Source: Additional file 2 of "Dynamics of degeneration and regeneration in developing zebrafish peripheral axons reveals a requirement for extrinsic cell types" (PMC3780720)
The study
The authors cut the posterior lateral line (pLL) nerve, a long sensory nerve lying close to the body surface, with a two-photon laser in living, anaesthetised zebrafish larvae. They film the axons by time-lapse imaging and test how other cell types (leukocytes, Schwann cells, sensory hair cells) affect what the axons do afterwards.

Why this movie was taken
It is part of the basic description of the injured nerve, filmed at short intervals soon after the cut. A 3 dpf neuroD::GFP (also written neuroD::EGFP) transgenic larva with no other treatment mentioned; GFP, shown in grey, labels the pLL axons, and the whole nerve is cut in this line. Single panel. Each frame is a projection of a confocal stack, 20X air objective, one frame per minute for about 2 h after axotomy; field of view 500 µm (printed as µM). No clock or scale bar is seen in the first and last frames; the exact delay between the cut and the first frame, and the orientation of the larva, are not stated.

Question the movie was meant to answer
What, if anything, happens to the nerve on either side of the cut in the first two hours after axotomy?

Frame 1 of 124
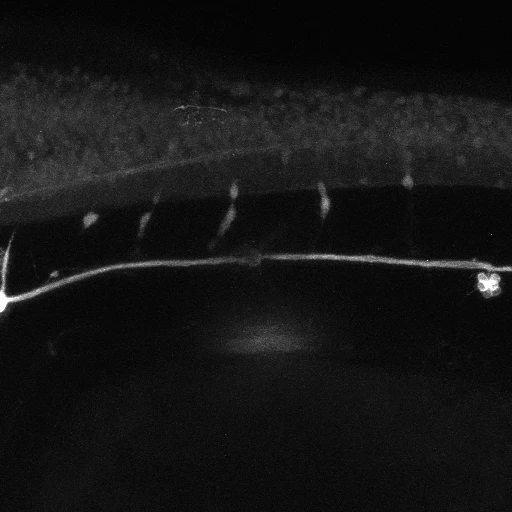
The posterior lateral line nerve carries water-motion signals from neuromasts, small skin organs whose hair cells excite sensory axons, to the hindbrain. The intensely GFP-positive mass at one end of the nerve is probably the edge of the ganglion holding the axons' cell bodies. The axons leave it as one smooth bundle and run down the flank past a neuromast, where a rosette of bright cells, probably hair cells, sits beside the nerve. NeuroD::GFP also marks other neurons: the spinal cord lies dorsally, and the evenly spaced cell clusters below it are probably dorsal root ganglia.

The laser has already severed the bundle midway between ganglion and neuromast, where a gap of roughly 25 µm holds only faint, hazy signal, perhaps spilled GFP or damaged tissue. If the ganglion is identified correctly, the proximal stump keeps its cell bodies, while the distal stump, still reaching the neuromast, has lost their supply of proteins and organelles. Yet both stumps are still smooth and continuous, with no beading or fragmentation. In other severed axons, calcium entry can cause rapid dieback at the cut ends, while the distal axon fragments only after a delay. The film tests whether the two stumps retract, swell, regrow or stay stable over two hours.

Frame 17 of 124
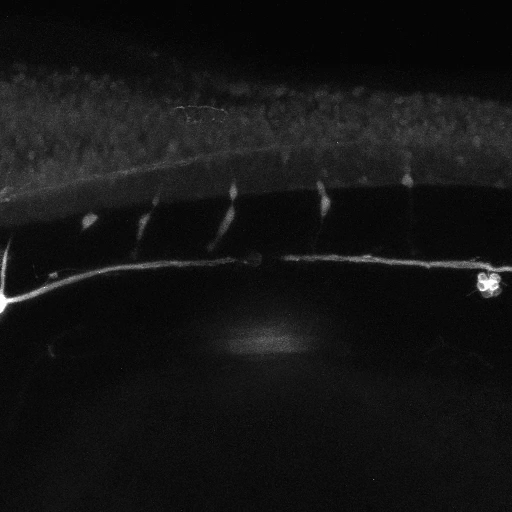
Both cut ends are dying back from the lesion, the distal stump further than the proximal one. The distal end draws back roughly 15–20 µm toward the neuromast, quickest in the first few minutes and then more slowly. The main proximal stump shortens by about 10 µm. It leaves a strand running to a small GFP-positive bead beside the lesion, and by about frame 14 the strand is too faint to follow, so the bead could be a severed remnant or the swollen tip of one axon lagging behind. The gap between the main stumps roughly doubles, while the faint round patch in it stays put, so it is probably lesion debris or scar and the tissue itself has not pulled apart.

GFP in the 50 µm or so nearest the cut also falls by a third to a half within about 8 minutes and then steadies, far more than in the nerve farther away. Cytoplasm has probably leaked from open axon ends. Shortening over minutes is slow for pure elastic recoil and fits the acute dieback known in other cut axons, where calcium entry switches on calpain on both sides within minutes (PMC5109185). The bundle's outline is becoming slightly uneven, but both main stumps remain continuous, so wholesale fragmentation has not begun.

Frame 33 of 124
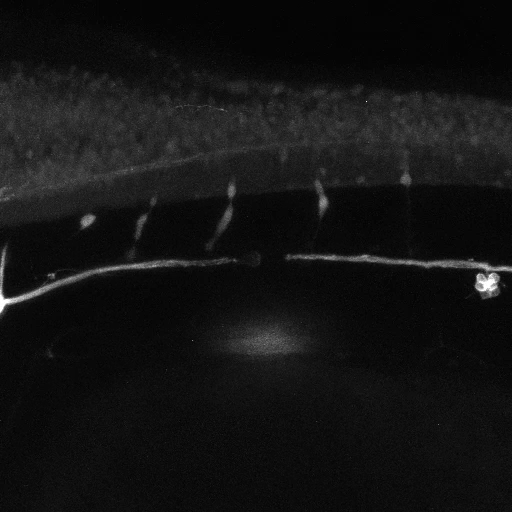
Distal dieback has nearly stopped, but a lagging axon on the proximal side is now withdrawing. The bead left beside the lesion stays put until about frame 27, then slides toward the ganglion by about 9 µm in 6 minutes and has almost rejoined the main stump. Debris would be unlikely to move straight back along the nerve, so the bead is probably the swollen end of an axon still joined to the stump by a strand too thin to see, and its retraction started long after the main dieback.

The distal end gives up only about 3–5 µm more, allowing for a slight drift of the whole larva, and barely moves after about frame 28. It now ends in a small, blunt, bright knob, perhaps membrane and cytoplasm gathering at sealed ends, although axons bunching together would look the same. GFP near the cuts no longer falls, which fits membranes that have resealed, though GFP cannot show this directly.

Near the cut, the proximal bundle looks thin and streaky, as if its axons are loosening from one another. The gap is now about 50 µm and neither end sends a growth process into it. The distal stump is uneven but unbroken as far as the neuromast, so early dieback remains a local event.

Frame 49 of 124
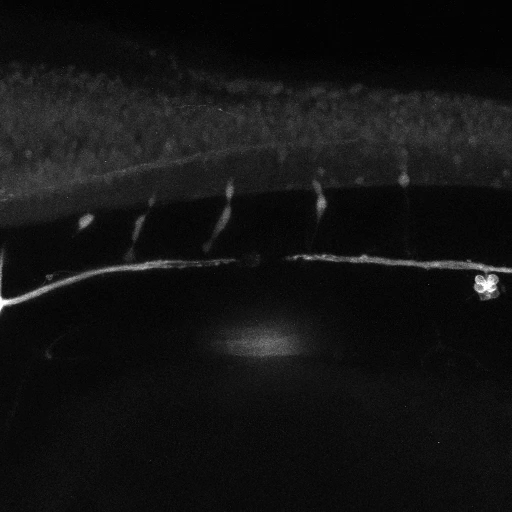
The outer ends of both stumps have almost stopped moving, but axons inside them are still withdrawing from the cut. The lagging proximal bead completes its retraction, merging with the main stump by about frame 41 after travelling some 15 µm in all, and briefly forms its blunt, bright tip. The distal knob slides about 6 µm back into its own stump, so the last 10 µm there becomes thin, dim and patchy. The gap is about 50–55 µm once the larva's slight drift is allowed for.

Further back, the thick, bright part of the proximal bundle gives up several micrometres toward the ganglion and brightens, while the strands ahead of it separate and stay dim. Photobleaching could not brighten one stretch, so GFP-filled cytoplasm is probably gathering where some axons have pulled back while others hold the end in place.

Because both stumps change in this way, losing the cell body cannot be the main cause; local injury is likelier. Farther out, the distal axons remain continuous to the neuromast, and neither stump extends a clear growth process into the gap.

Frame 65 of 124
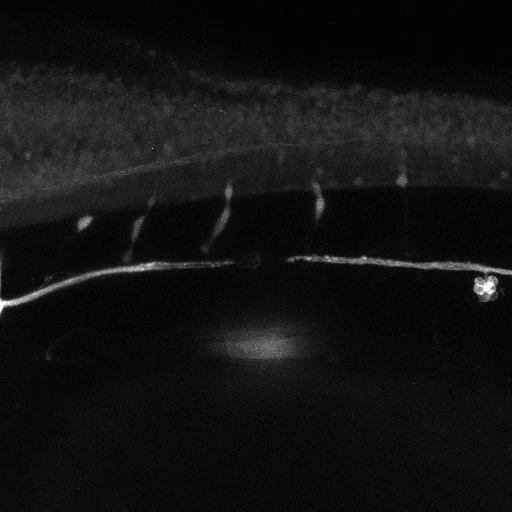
The outer ends look settled, but axons are withdrawing within both bundles. Allowing for the larva's slight drift, neither tip shifts by more than a few micrometres and the gap is about 55 µm. Behind the proximal tip, however, the thick, bright part of the bundle ends some 8 µm closer to the ganglion than before and continues to brighten. In the distal stump a faint swelling, about 40 µm behind the tip, has crept roughly 10 µm toward the neuromast.

On both sides, then, material moves away from the cut. That means toward the cell bodies in one stump and away from them in the other, so one-way transport along the axons cannot explain both. The likeliest reading is that individual axons are retracting at different depths, each with a swollen end, while neighbours keep the tip in place; cytoplasm being squeezed away from the injured zone is also possible.

The distal bundle is slightly lumpy but unbroken to the neuromast, about an hour into filming. Its axons evidently keep their structure for now without their cell bodies, consistent with the lag before fragmentation described for cut zebrafish sensory axons (PMC7957880).

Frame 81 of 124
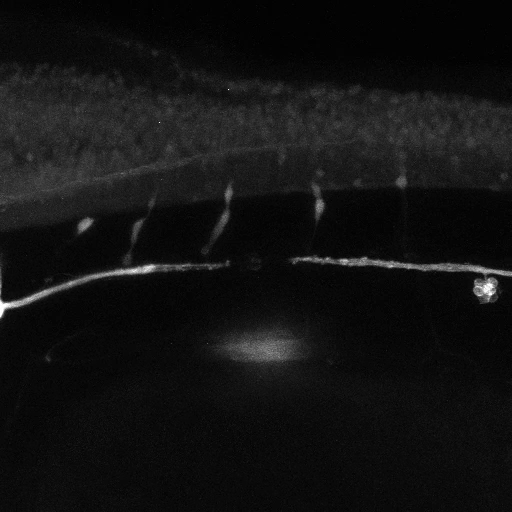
Axons go on withdrawing inside both stumps, and the outer ends now slip back slightly too. Relative to the nearly stationary ganglia and neuromast, each cut end gives up roughly 2–4 µm, gradually rather than in a burst, and the gap widens from about 55 to about 60 µm. This is much slower than the initial distal retraction. It probably reflects continued cytoskeletal disassembly or thinning of individual axons at the injured ends, and because both sides do it, loss of the cell body cannot be the sole cause.

The proximal bundle now narrows abruptly about 70 µm behind its tip, from a thick, bright portion to a few thin, uneven strands. The thick portion has drawn back another 5 µm and brightened, as expected if more axons have withdrawn to that depth while others still reach the tip, which ends in a small hook.

In the distal stump the travelling swelling moves about 10 µm further toward the neuromast, roughly 0.6 µm per minute, and a second one appears farther along. They are probably the ends of retracting axons or boluses of displaced cytoplasm. The stump remains continuous to the neuromast, and neither end sends a growth process into the gap.

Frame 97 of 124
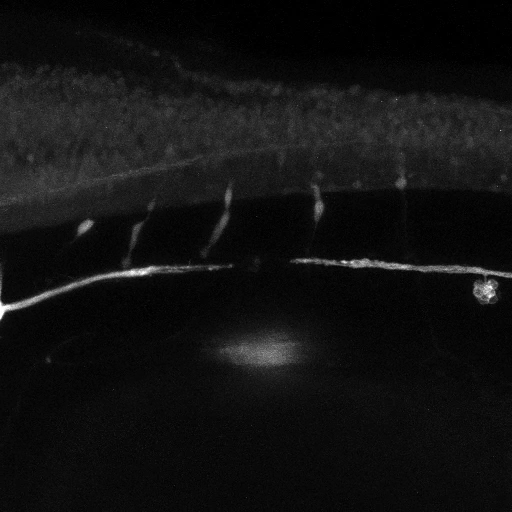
The proximal end creeps back toward the lesion while the distal end stays put, yet distal axons keep withdrawing inside their bundle. Measured against the almost stationary ganglia, the proximal tip regains about 3 µm, mostly in the first half of the interval, and the gap narrows to about 58 µm. This could be the first outgrowth from axons still attached to their cell bodies, but so small an advance, with no clear growth cone, could also be strands relaxing or refilling with GFP.

The distal bundle thins over roughly the 50 µm nearest the cut and thickens just beyond, mirroring the step in the proximal stump. The travelling swelling has moved another 8 µm or so toward the neuromast and the second one about 12 µm, and GFP rises in the thickened stretch as it falls in the thinned one. No cell body supplies this stump, so cytoplasm already in it has probably been carried or pushed away from the cut by retracting axons, while others hold the tip in place. The proximal step no longer moves. Beyond these altered ends, the distal axons remain unbroken to the neuromast.

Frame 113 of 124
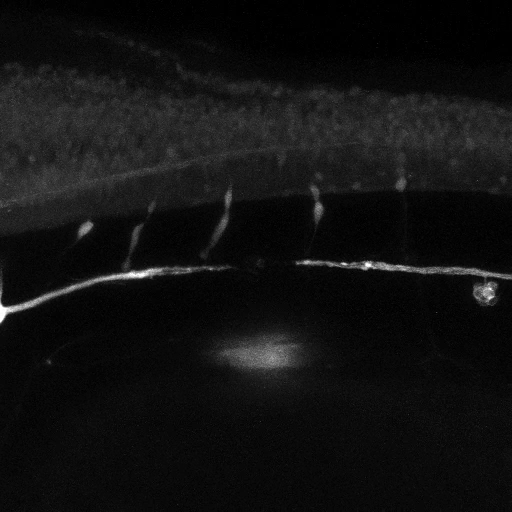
The distal stump is dying back again, while a fine process begins to show ahead of the proximal end. Measured against the nearly stationary ganglia and neuromast, the distal tip withdraws about 4–5 µm, mostly in the second half of the interval, and the gap between the blunt ends widens to nearly 65 µm. On the proximal side the blunt end gains no ground, but a faint, thin strand now reaches up to about 8 µm beyond it toward the lesion. It may be a first sprout from axons still joined to their cell bodies, although a strand that was already there could have refilled with GFP or come into focus.

Inside the proximal bundle, the thick, bright portion keeps brightening but its edge stays in place, so withdrawal to that depth has probably finished.

In the distal stump, the travelling swelling has advanced about 15 µm further and brightened into a compact mass about 70 µm behind the tip. It has moved there through the bundle, which suits the end of one or more retracting axons, or cytoplasm pushed ahead of them, better than a swelling formed on the spot. It is not yet fragmentation, because the bundle remains unbroken to the neuromast.

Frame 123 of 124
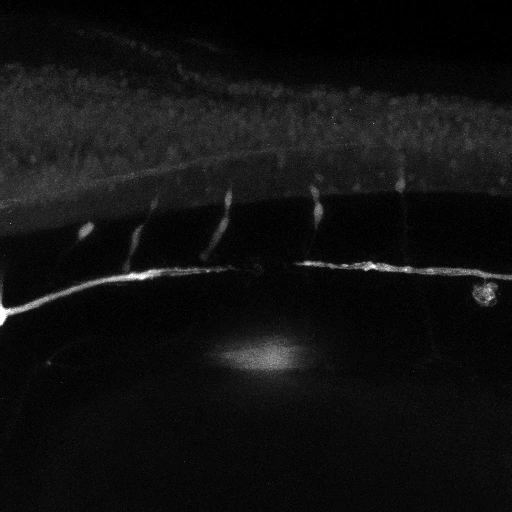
The cut ends hardly move in these last 10 minutes, but the fine proximal process persists and distal swellings still travel. The late distal dieback has paused and the gap between the blunt ends stays near 65 µm. The process ahead of the proximal end becomes clearer without lengthening much, and the tip now looks forked. This makes an early sprout a little more plausible, but 8–10 µm is too little to call regrowth. The main distal swelling moves about 6 µm further toward the neuromast and becomes longer and less compact, so it is probably cytoplasm or a retracting axon end moving through the bundle rather than a fixed bead heralding fragmentation.

Over about two hours, then, both tips retract, fastest at first and distally. Axons inside each bundle then withdraw over a longer period, away from the cut on both sides and to different depths. The distal axons still reach the neuromast unbroken, so losing their cell bodies has not yet made them fragment. The proximal axons, probably still joined to theirs, show at most a first tentative process. This fits local injury driving the early dieback, with fragmentation and regeneration as later, separate processes that this film ends too soon to show.

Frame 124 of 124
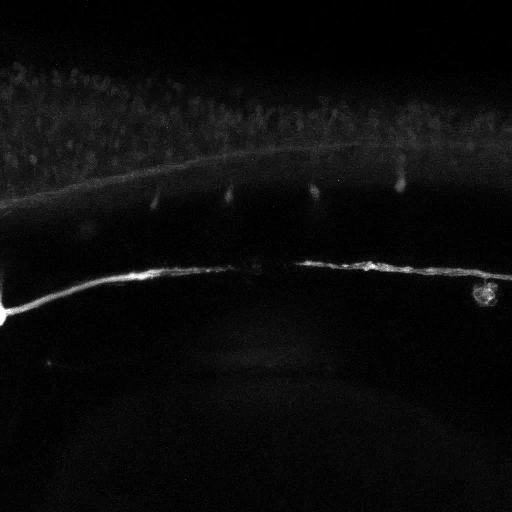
The injured nerve does not change in this last minute. Both cut ends hold their positions, the gap between the blunt ends stays near 65 µm, and the distal bundle still reaches the neuromast unbroken. The fine process at the proximal tip, the thin strands behind it and the swollen stretch of the distal stump are all still there, so the slow remodelling of the past two hours is not visible over a single minute.

The abrupt loss of the lower parts of the presumed dorsal root ganglia, and of the diffuse signal ventral to the nerve, is almost certainly not cell death: several separate structures dim together while the nerve and neuromast stay sharp, as expected if the final stack missed some depths. These ganglion cells therefore probably lie at a different depth from the superficial nerve, and their apparent closeness to it in projection need not mean contact. The conclusion from my last note stands: early dieback at both ends, continued withdrawal inside the bundles, and neither distal fragmentation nor sustained regrowth by the end of filming.

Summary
The posterior lateral line nerve carries hair-cell signals from neuromasts toward the hindbrain. The cut leaves a proximal stump, probably still attached to its ganglion, and a distal stump without cell bodies. Times count from the first frame, because the delay after the cut is unknown.

Over the first 16 minutes both ends die back and lose GFP near the cut. The distal end loses 15–20 µm and the main proximal stump about 10 µm. A lagging proximal axon, ending in a bead, retracts about 15 µm between 27 and 40 minutes. The gap grows from about 25 µm to 50 µm by 32 minutes, then slowly to about 60 µm by 80 minutes and 65 µm at the end.

The nearly still tips hide movement inside the bundles. From about 30 to 80 minutes the thick part of the proximal bundle draws back toward the ganglion. From about 40 minutes to the end a distal swelling travels some 50 µm toward the neuromast, about 0.6 µm per minute. Individual axons are probably withdrawing to different depths. Calcium-driven cytoskeletal breakdown followed by membrane sealing, known from other cut axons, would explain the fast-then-slow course of the tips, but GFP shows neither step. The distal bundle becomes lumpy but stays continuous to the neuromast.

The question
Both sides of the cut retract, rapidly at first and then slowly, with the distal tip losing more. Comparing frames 1, 17 and 33 shows the early dieback; frames 27 to 41 show the proximal bead withdrawing; frames 41 to 123 show the distal swelling travelling. Frames 113 to 124 show a faint process 8–10 µm beyond the proximal end, possibly a first sprout, but no sustained regrowth and no wholesale distal fragmentation. A single cut axon filmed in the same study, by contrast, breaks into a row of separate beads about an hour after its first frame.

The movie answers the question clearly for the whole nerve in this one larva. It answers only partly for individual axons, because every axon carries GFP and single-axon breaks or sprouts could be hidden in the bundle. Retraction before the first frame was missed, and one larva cannot show how typical the distal–proximal difference is.

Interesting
1. Swellings move away from the cut in both stumps, so toward the cell bodies in one and away from them in the other. GFP in the thickened proximal stretch roughly trebles. One-way transport cannot explain both sides; retracting axon ends or displaced cytoplasm could. The movement is clear; its cause is uncertain. Labelling single axons, together with a membrane marker and a calcium sensor, would separate these ideas.

2. The neuromast changes from a bright, compact rosette (frames 1 and 33) to a dimmer cluster of hair-cell outlines (frames 81–124). A small superficial cell cluster near the ganglion fades as well, while one dorsal root ganglion brightens, so a slow change in depth is the likeliest cause. My confidence in a biological response to losing afferents is low; in another movie of this study neuromasts persist while the nerve degenerates. Deeper stacks of cut and uncut larvae with a hair-cell marker would test it.

3. The faint round patch in the gap dims and hollows into a ring by about frame 73, and later a smaller bright blob shifts about within its outline. It could be axon debris, a laser scar, or a phagocyte holding swallowed GFP. My confidence in a phagocyte is low. Imaging labelled leukocytes and Schwann cells, and then repeating the cut with macrophages removed, would identify it.

